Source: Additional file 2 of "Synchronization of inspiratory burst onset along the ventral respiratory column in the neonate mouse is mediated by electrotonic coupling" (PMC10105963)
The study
The authors cut neonatal mouse hindbrain sagittally to expose the ventral respiratory column, which runs rostrocaudally in the ventrolateral medulla. The isolated tissue still produces a breathing rhythm. They record calcium signals optically to study how inspiratory bursts begin.

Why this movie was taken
It is an example of the high-speed recordings of the intact network, without blockers (P4 mouse). GCaMP6F is expressed in the germline, so neurons and glia both carry it; brighter means more calcium. Widefield, 10X, 100 Hz, slowed for playback (10 fps in the caption, 20 fps in the online file name). Five inspiratory bursts are shown, with the expiratory intervals cut out. One field; D and R arrows mark dorsal (up) and rostral (right). Scale bar 200 µm. The film starts with raw-looking images; later frames look processed, probably by subtracting an earlier image, as elsewhere in the paper. Magenta outlines on the last burst are regions of interest. No clock is printed.

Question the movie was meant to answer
Where in the field does calcium rise during each inspiratory burst, and with what relative timing between places?

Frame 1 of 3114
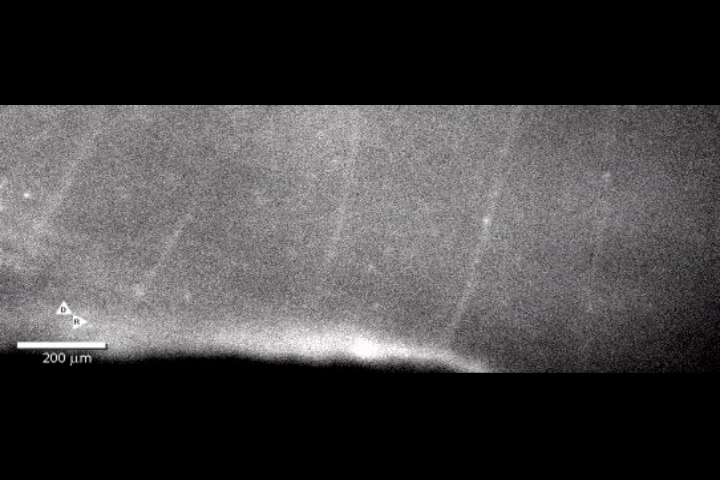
The ventral respiratory column is a chain of interconnected neuron groups along the ventrolateral medulla, and this sagittal cut leaves its rostrocaudal length in one plane, with the ventral surface of the brainstem below. In other work, inspiration depends on the preBötzinger complex, where excitatory interneurons recruit one another through glutamatergic synapses, aided by intrinsic inward currents, until the population bursts. The burst then spreads to premotor and motor neurons, while inhibitory neurons shape the pattern. Firing opens voltage-gated calcium channels, so GCaMP6F brightens with a short lag. Glia carry the sensor too, and their signals are usually slower. Sampling every 10 ms, the experiment asks where calcium rises first in each burst and whether other sites follow or join almost together.

For now no burst can be identified: the parenchyma glows diffusely, with only a few bright points that could be single cells, and no active cluster stands out. The strong band along the ventral margin is probably resting fluorescence from sensor-rich superficial tissue, since one raw image cannot separate high baseline from a calcium rise. The thin oblique strands running dorsoventrally are probably vessels or fibre and glial processes. The network is probably between bursts, but later frames must confirm that.

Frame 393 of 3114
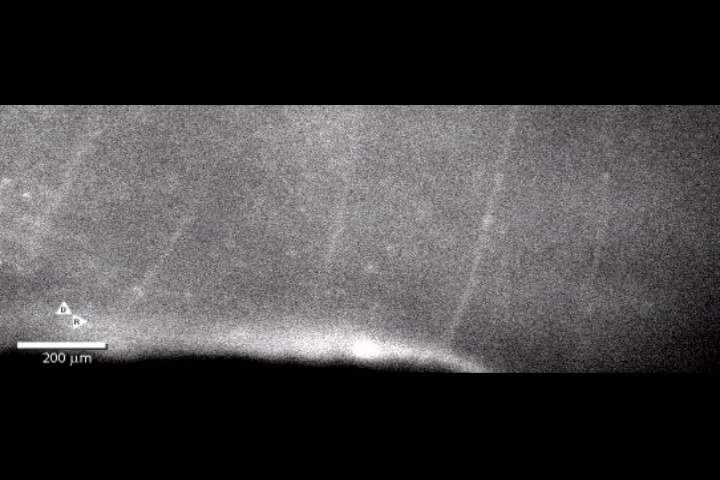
The network has fired its first visible inspiratory burst and has largely returned to rest, confirming that the opening was between bursts. After a quiet stretch, GCaMP6F rises by roughly a quarter to a third in three places: a broad caudodorsal zone, an oval dorsal patch, and a ventral zone just rostral to the long oblique strand, with a smaller focus beyond it. The tissue between brightens less, probably neuropil, out-of-focus cells and scattered light. Some cell-sized spots, probably active somata, stand out.

All three sites leave baseline within about one sampled step of each other, near frame 215. They then climb at different speeds: the ventral rostral zone reaches half its rise first, the caudodorsal zone about 2 frames later and the dorsal patch about 3 frames later. This fits neurons recruited almost together by excitatory synapses, with faster or more synchronous recruitment rostrally, though local calcium buffering could also set the slope. The ventral rostral signal also falls to half about 12 frames before the others, as firing stops and calcium is cleared.

The dorsal patch could be nucleus ambiguus and the ventral one a parafacial or facial group, but no marker confirms this. The ventral margin changes by only about 2%, supporting resting fluorescence there.

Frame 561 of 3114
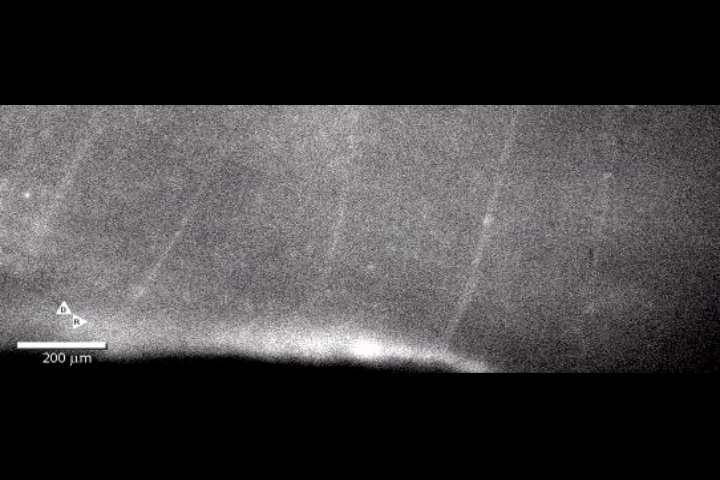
The inspiratory network stays between bursts: the caudodorsal, dorsal and ventral rostral sites lose the last of their burst signal and then lie flat. They end a few percent below their opening level, as does tissue outside them, which points to bleaching rather than to a calcium change. In other work, excitatory preBötzinger neurons are less excitable for about two seconds after a burst, with an afterhyperpolarization to which outward currents, including that of the sodium pump, may contribute (PMC5827754). Sparse firing could be rebuilding excitation here, but it would be hard to detect against widefield background and noise.

One small focus does change. At the ventral margin, below the ventral rostral zone, it brightens steadily against its surroundings while the burst sites rest, after having dimmed through the opening and the burst. The tissue does not move measurably, so this is probably a slow calcium rise in a superficial cell or small group, not tied to this burst.

One cell-sized spot near the caudal edge stays bright throughout and did not stand out further from its surroundings during the burst, so it probably has a heavy sensor load, high resting calcium or tonic firing rather than purely inspiratory activity.

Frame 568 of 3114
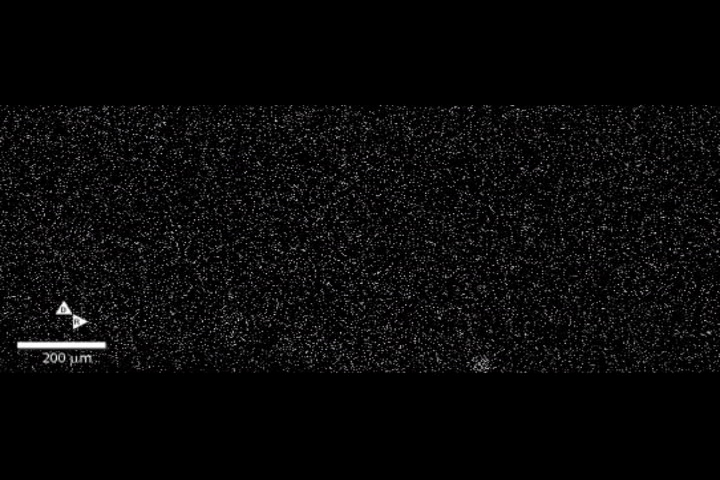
The network is quiet. The sudden darkening is the switch to change images, probably made by subtracting an earlier image, and not a loss of calcium. From here brightness reports a rise in GCaMP6F signal rather than its total amount, and the new images need not continue directly from the raw ones. Only scattered, noise-like specks remain, with no cluster in the burst zones, so no population is recruited detectably, although sparse spiking in single preBötzinger neurons could hide in this noise.

The oblique strands, the ventral margin and the steady caudal cell have all dropped out, which strengthens the view that their fluorescence is constant and unrelated to this moment of the rhythm. It does not tell whether that cell fires tonically or simply carries much sensor, since both would cancel.

One faint cluster remains at the ventral edge, near the foot of the long oblique strand. It is the same focus that waxed and waned in the raw images, so it is probably a real local calcium rise in superficial cells rather than movement at a bright edge. It lies outside the burst sites and is not burst onset.

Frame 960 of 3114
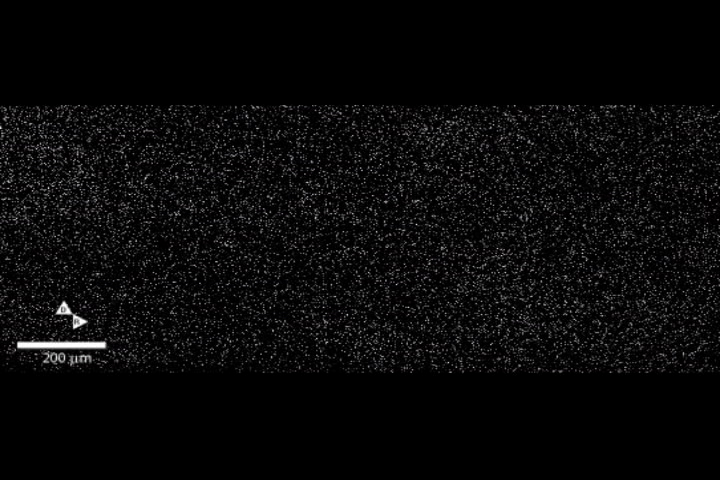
The movie shows its first inspiratory burst again, now as change images: the pixel noise of the opening raw images reappears, inverted, as the subtracted reference, and the burst comes about 563 frames later in the file. This is therefore a clearer view of the same event, not a second burst.

With constant fluorescence removed, GCaMP6F rises at three main sites: a broad caudodorsal zone, the compact dorsal patch, and the ventral rostral zone with a smaller focus beyond it. A fainter band joins the caudal and dorsal sites, probably neuropil and scattered neurons of the column, and one cell-sized spot lies below it. The caudal zone may hold preBötzinger or premotor neurons. The ventral rostral zone climbs fastest, reaching half its rise about 6 frames before the caudodorsal zone and 10 before the dorsal patch. It also peaks and softens first, while the others hold longer, which could reflect shorter firing or faster calcium clearance. By now the sites have mostly recovered.

Two foci near the ventral margin follow another schedule. The one below the ventral rostral zone fades to a minimum while the network bursts. A second, about half a millimetre further caudally, peaks just before the burst and falls during it. They are probably cells with slow, independent calcium changes.

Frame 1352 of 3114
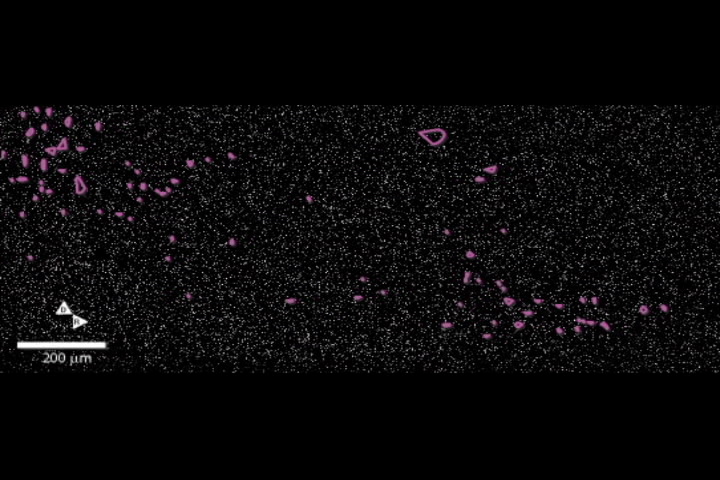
The inspiratory neurons have already recovered from their burst, and the network stays quiet. The burst sites turn darker than their surroundings because the images subtract a frame from about 235 frames earlier, which now contains the burst itself. The darkness begins at all three sites together, near frame 1020, at just that delay after burst onset. By then GCaMP6F was nearly back at its pre-burst level, so this is an inverted echo of the burst and not a fall of calcium below rest. The ventral rostral zone loses its darkness about 20 frames before the caudodorsal zone and dorsal patch, which simply repeats its earlier decline during the burst.

The outlines now overlaid are analysis regions, not calcium. Many are about cell-sized and crowd the caudodorsal and ventral rostral zones, with few between, so the authors probably picked out active cells or small groups there. No burst is visible beneath them.

Both ventral-margin foci brighten and fade again during this quiet stretch, the rostral one peaking slightly before the caudal one. Their return without a burst marks them as local, slow calcium changes, perhaps in superficial glia or tonically active cells.

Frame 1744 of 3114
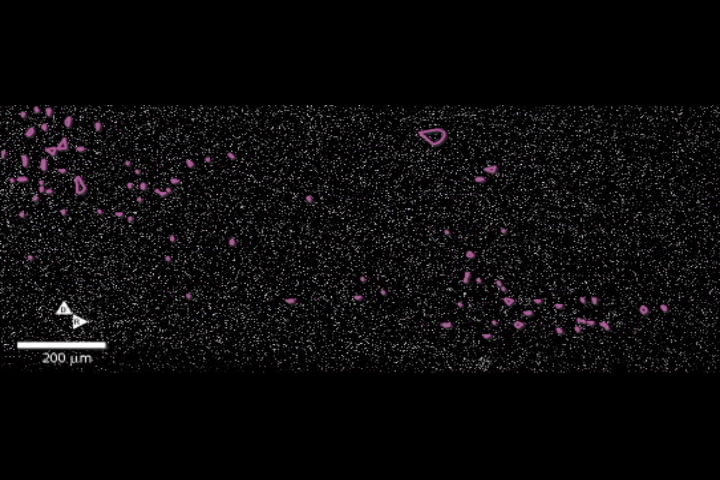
The inspiratory network stays between bursts: GCaMP6F shows no coordinated rise in the caudodorsal zone, the dorsal patch or the ventral rostral zone. The caudodorsal zone drifts up very slightly late in the interval, by less than a tenth of its burst rise, too little and too slow to be a burst. Sparse spiking may still be rebuilding excitation. Because the reference image moves, a slow pre-inspiratory rise would be partly cancelled, so quiet here does not mean silent neurons.

The two ventral-margin foci both light up together partway through and then fade, while the burst sites stay quiet. Each is about 30 µm across, so it could be one cell with its processes or a few neighbours. The rostral focus peaks close to 500 frames after its previous peak, and the caudal one about 460 after its own. They have therefore recurred at fairly regular intervals without an inspiratory burst, which fits cells with their own calcium oscillation. In other work some astrocytes of the parafacial region oscillate rhythmically, but only about once a minute (PMC5648524). If each frame is one 10 ms sample, these cycles take about five seconds, so spontaneously active neurons or vessel-wall cells are also possible.

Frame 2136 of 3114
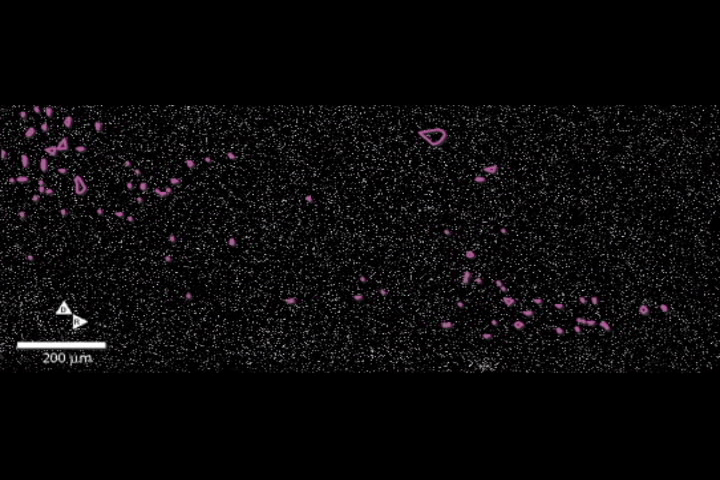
The inspiratory network remains between bursts. GCaMP6F shows no coordinated rise in the caudodorsal zone, dorsal patch or ventral rostral zone, and the slight caudodorsal drift of the previous stretch subsides. The dark echo that follows a burst is also absent, which argues against a burst having come and gone unseen. Calcium in these populations is therefore probably steady. Excitatory neurons may be regaining excitability and firing sparsely, but this signal cannot show that.

The focus at the ventral margin, below the ventral rostral zone, fades to a minimum near frame 1940 and is now climbing again in the same place. The caudal ventral focus dims sooner, near frame 1860, and has already passed its next peak. The two peaked together in the previous stretch and have now slipped apart, so each keeps its own interval, the caudal one shorter. That separation argues against a shared cause such as whole-tissue movement, and against drive from the inspiratory network. It fits two cells or small groups with independent calcium oscillations.

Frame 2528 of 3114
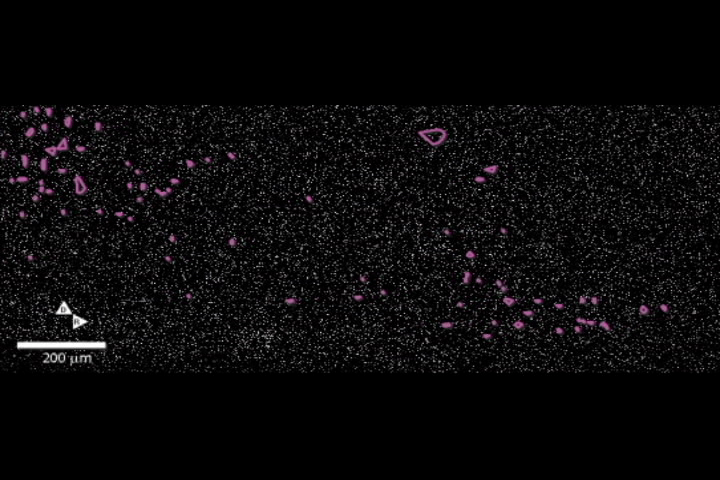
The inspiratory populations remain between bursts: GCaMP6F shows no coordinated rise or dark echo in the caudodorsal zone, the dorsal patch or the ventral rostral zone. As before, this leaves room for sparse or slowly building firing that the subtraction and noise would hide.

The cells that do change lie outside the outlined network. The focus below the ventral rostral zone peaks early, about 550 frames after its previous peak, and then fades. The caudal ventral focus, roughly half a millimetre away, dims and then brightens again, peaking near frame 2500, about 460 frames after its last peak. It is not a new event but the same small site recurring, well above its surroundings. The two are now close to opposite in phase, having peaked together about 850 frames ago. This rules out a single wave passing from one to the other at a fixed delay and supports two independent oscillators. Neither is followed here by an inspiratory burst. They could be superficial glia, tonically active neurons or vessel-associated cells, and the shared sensor does not distinguish these.

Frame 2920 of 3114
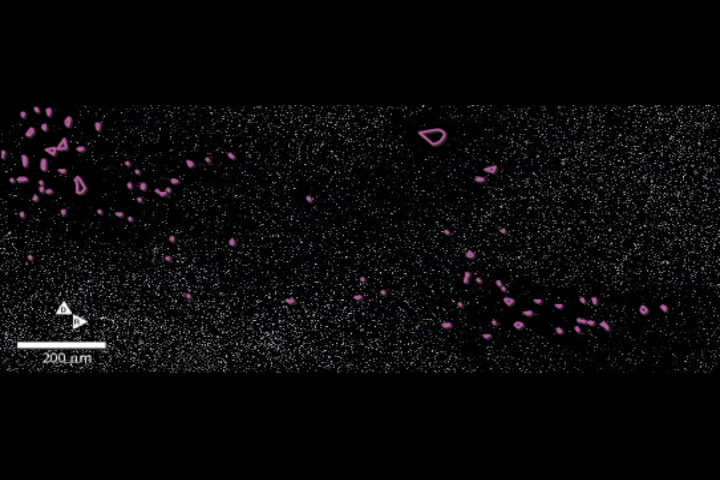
The network fires a second inspiratory burst, about 1,800 frames after the first. All three sites leave baseline within about one sampled step, near frame 2588. The ventral rostral zone again climbs fastest and reaches half its rise about 8 frames before the caudodorsal zone and 11 before the dorsal patch, the same order as before. This repeat supports quicker recruitment of the ventral rostral cells and a slower build-up in the dorsal patch, perhaps follower motor neurons driven by premotor input. It does not show that the rostral cells start the burst: calcium kinetics may differ between sites, and preBötzinger firing could precede any detectable calcium.

This burst also carries a second, smaller wave. The ventral rostral signal softens first, then rises again near frame 2725, with a slight rebound caudodorsally and none clear in the dorsal patch. Part of the network was therefore probably re-excited before it had fully recovered. The sites then turn dark together about 235 frames after onset, the inverted echo left by the moving reference.

The focus below the ventral rostral zone also brightens, but its peak falls on its own recurring schedule. At the first burst it was fading, so this overlap is probably coincidence.

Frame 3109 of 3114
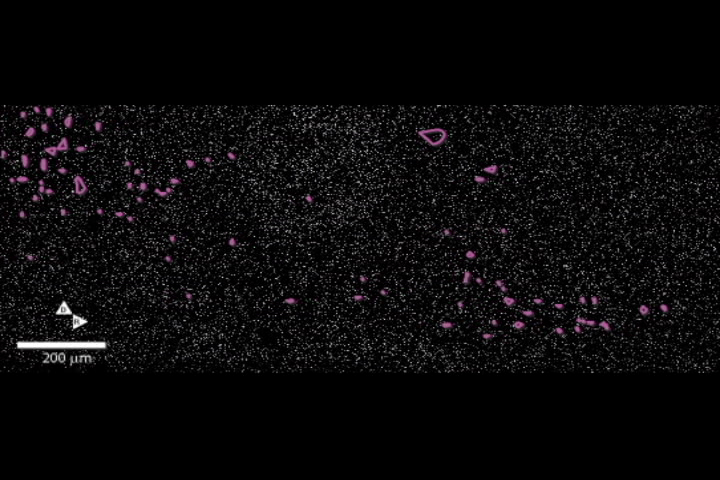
The inspiratory network is quiet after its second burst. The caudodorsal zone, dorsal patch and ventral rostral zone are at first dark because the subtracted reference still contains the burst, so the darkness is an inverted echo and not calcium below rest. Even the brief second wave leaves its mark: the ventral rostral darkness eases for a moment where the dip between the two waves is being subtracted. The sites refill at nearly the same time, the ventral rostral zone slightly ahead, and match the background by the end. No further burst occurs.

The caudal ventral focus brightens and fades once more, peaking near frame 2900, about 400 frames after its last peak, so the burst did not visibly reset its rhythm. The rostral focus is near its minimum and only begins to recover.

Late on, a diffuse brightening some 0.3 to 0.4 mm across grows dorsally between the caudodorsal zone and dorsal patch and is still rising when the movie stops. It spares the outlined burst sites and was not seen at the same delay after the first burst, so it is probably slow neuropil or glial calcium rather than a new burst, although a changing background cannot be excluded.

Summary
In other work, excitatory preBötzinger neurons recruit one another until they burst, then drive premotor and motor neurons. Firing opens calcium channels, so GCaMP6F brightens, and it fades as calcium is cleared.

The file shows two separate inspiratory bursts, not the five described. The first appears twice: in raw images (rise near frame 215, largely faded by frame 393) and again as change images (rise near frame 780, mostly recovered by frame 960), because the change images restart the same recording about 563 frames later. The second burst rises near frame 2588. Both involve the caudodorsal zone, the compact dorsal patch and the ventral rostral zone, and in raw images calcium signal there rises by about a quarter to a third.

The change images subtract a frame from about 235 frames earlier, so each burst leaves an inverted dark echo (near frames 1020 and 2825) after calcium has mostly recovered. Between the bursts the outlined network looks quiet for about 1,300 frames, although sparse firing could be hidden. Two small ventral foci oscillate throughout. The stretch between bursts looks uncut, but with no clock the frame gap is only a burst period of about 18 s if each frame is one 10 ms sample.

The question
Largely answered for location. Calcium rises caudodorsally, in the compact dorsal patch and in the ventral rostral zone with a smaller focus beyond it, and a fainter band joins the first two.

Timing is partly answered. In both bursts all sites leave baseline within about one sampled step (6 frames), so no single starting site can be named. They differ in how fast they climb: in the raw images the ventral rostral zone reaches half its rise about 2 frames before the caudodorsal zone and 3 before the dorsal patch, and in the second burst about 8 and 11 frames before. The processing stretches these gaps, since the first burst seen as change images gives about 6 and 10. The authors' onset animation, from the same dataset, agrees: averaged over regions, the ventral rostral outlines have earlier onsets than the caudodorsal ones in each of 16 breaths, while its earliest step can already hold cells of both regions. The best reading is a nearly simultaneous, distributed onset with quicker recruitment rostrally. Calcium kinetics could contribute to that lead, and earlier preBötzinger firing may be invisible.

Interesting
1. The ventral rostral zone rises fastest and softens first in both bursts. Its neurons may fire in a more synchronous, shorter volley, or handle calcium faster. Confidence: high for the order, low for the cause. Test: record spikes and calcium together there and caudodorsally, and measure rise and decay on unsubtracted data at full frame rate.

2. Two foci about 30 µm across, near the ventral margin and half a millimetre apart, brighten again and again: the rostral one every 490 to 550 frames and the caudal one every 380 to 460. The raw images show the same changes without measurable tissue movement. They drift in and out of phase with each other, and the rostral one fades at the first burst but peaks at the second, so they are not locked to inspiration. Rhythmic astrocytes are known in the parafacial region but cycle about once a minute (PMC5648524), probably much slower than this, so tonically active neurons or vessel-wall cells are also candidates. Confidence: high that they oscillate, low for identity. Test: use cell-type-specific sensors and block spikes with tetrodotoxin.

3. The second burst has a smaller second wave about 100 frames after the first peak, clear in the ventral rostral zone, slight caudodorsally and not clear in the dorsal patch. Part of the network may be re-excited before it has recovered. Confidence: moderate for the event, low for the cause. Test: see over many bursts whether motor output shows a matching doublet.

4. After the second burst, diffuse brightening grew dorsally between the caudodorsal zone and the dorsal patch (frame 3109), sparing the outlined sites. It was not seen at the same delay after the first burst. It could be slow glial or neuropil calcium, or uneven background. Confidence: low. Test: average many cycles aligned to motor output, using separate neuronal and glial sensors.

